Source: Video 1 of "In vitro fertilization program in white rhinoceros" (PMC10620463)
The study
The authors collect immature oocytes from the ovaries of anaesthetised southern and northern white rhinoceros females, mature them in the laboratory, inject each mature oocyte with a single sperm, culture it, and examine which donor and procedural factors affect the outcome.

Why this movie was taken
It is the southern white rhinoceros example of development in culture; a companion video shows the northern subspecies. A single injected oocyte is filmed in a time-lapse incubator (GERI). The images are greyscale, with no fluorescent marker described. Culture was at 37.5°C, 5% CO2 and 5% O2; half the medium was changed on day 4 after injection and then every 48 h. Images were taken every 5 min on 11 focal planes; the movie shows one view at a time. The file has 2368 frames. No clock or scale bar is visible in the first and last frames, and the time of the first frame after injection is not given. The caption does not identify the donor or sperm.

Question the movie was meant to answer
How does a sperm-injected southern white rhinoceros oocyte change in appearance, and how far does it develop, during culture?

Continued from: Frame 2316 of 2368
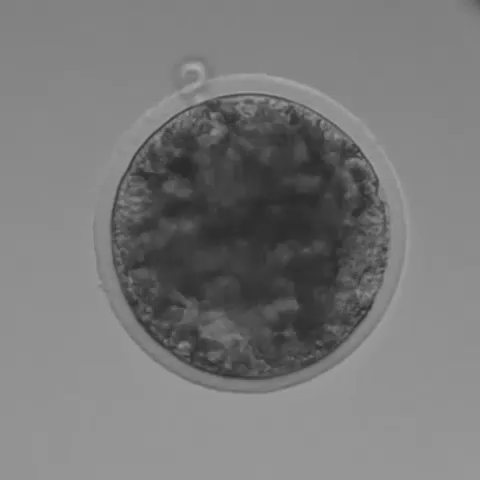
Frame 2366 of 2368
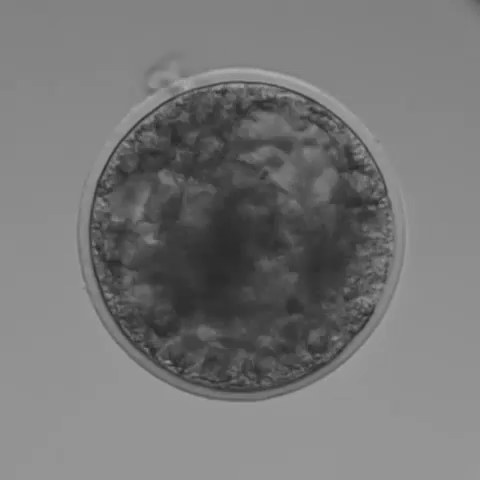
The embryo ends the film as what is probably an expanded blastocyst, still inside its zona and at its largest after further leak-and-refill cycles. It slackens by about 5% in diameter and refills, then collapses hard, by about 10%, so that the rim cells bulge into scallops and the zona recoils and thickens. A first recovery gives way to another, smaller contraction, and only then does the embryo swell past its earlier size within about three image steps. Its diameter ends 9–10% larger (about 30% in volume if spherical), with the zona roughly a quarter thinner. Resealed trophectoderm is probably pumping in fluid faster than it leaks.

The lower pale area fades at the first slackening, returns on refilling and vanishes again on collapse, and broader pale patches open in the upper half during the final expansion. That link with filling favours fluid spaces or stretched, thinned cells, perhaps parts of a forming blastocoel. The dark core could contain an inner cell mass, but none is distinguishable.

The curled body outside the zona rounds up, disappears, then returns at the same site as a bright bead that lengthens outward. It is absent at an intermediate peak when the embryo is as large as when the body first appeared, so size alone does not control it. Repeated extrusion through a weak point is likely, although a shift out of focus could hide it between times. No hatching is visible.

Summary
The injected egg runs first on maternal stores, then builds an epithelium that pumps fluid. Times are frame numbers, because the real interval between images is uncertain.

The egg starts as one cell close against its zona (frame 1) and opens a perivitelline space by 301. Its cortex furrows and relaxes again (about 313–333), then furrows deeply and fragments around 506–511. At least two cells, probably three overlapping ones, are present by 811, and three large, unequal ones are clear by 971. Asynchronous subdivision continues to about 1361. Boundaries then fade into apparent compaction by 1651, with small bodies left outside.

The surface loosens briefly (1716), then becomes a smooth outer layer (1766–1816), probably early trophectoderm. From 1886 to 1971 the embryo fills its zona and begins to pulse. It stretches the zona by 2001, collapses at 2006 and repeatedly recovers, probably as ion-driven water uptake alternates with junctional leakage or contraction. By 2366 its diameter is nearly 30% above the starting egg, about double the volume if spherical, and the zona is roughly half as thick, allowing for a change of focal plane near 2185.

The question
The movie answers this partly. The changes in appearance are clear: single cell (1), uneven cleavage with fragmentation (811–971), apparent compaction (1651), a smooth outer layer (1766–1816), then expansion and collapse (2001–2366). The furthest stage is probably an expanded blastocyst still inside its zona (2366), supported by zona thinning, by recoil on collapse (2006) and by pulsing, which with a clear trophectoderm layer is used to recognise horse blastocysts [PMC13244186].

The stage is not certain, because the interior stays dark and no single blastocoel or inner cell mass can be identified, whereas most blastocysts in earlier white rhinoceros work had a clearly detectable inner cell mass [PMC6031672]. Pronuclei and nuclei are also never seen, so the movie does not prove sperm contribution or normal chromosome segregation. One embryo without a clock cannot give typical timing or success rates.

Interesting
1. The embryo collapses and refills at least 18 times (1886–2366), losing about 4–10% of its diameter each time; the larger collapses can take a single image. Its outer layer probably leaks and reseals, perhaps around mitoses or contractions. I am confident of the cycles, less so of their cause. Membrane and nuclear dyes, junction staining, and ouabain or myosin inhibition in a model such as the horse could separate pumping, division and contraction.

2. The embryo reaches expansion despite fragmentation, a first furrow that relaxed and uneven early cleavage, with small bodies excluded at compaction (1651–1766). In horses, 41% of embryos that became blastocysts had an abnormal first cleavage [PMC13244186], so blastocyst formation does not certify a normal start. The embryo may tolerate lost cytoplasm or leave abnormal cells outside. Exclusion is fairly clear, but selection of abnormal cells is speculative. DNA staining and single-cell sequencing of excluded bodies and the main embryo would test it.

3. A curled body appears outside the zona at the upper left during strong expansion (2316), is lost from view, and returns at the same site (2366). A faint patch in the zona marks that site from about 2185, and the northern companion embryo also gathers material outside one part of its zona as it expands and pulses. Pressure may force material through a fixed weak point, perhaps the injection track. I am moderately confident of extrusion at a fixed site, but the injection track is a guess. Mapping the injection site, reviewing all focal planes and staining membrane and DNA would help.

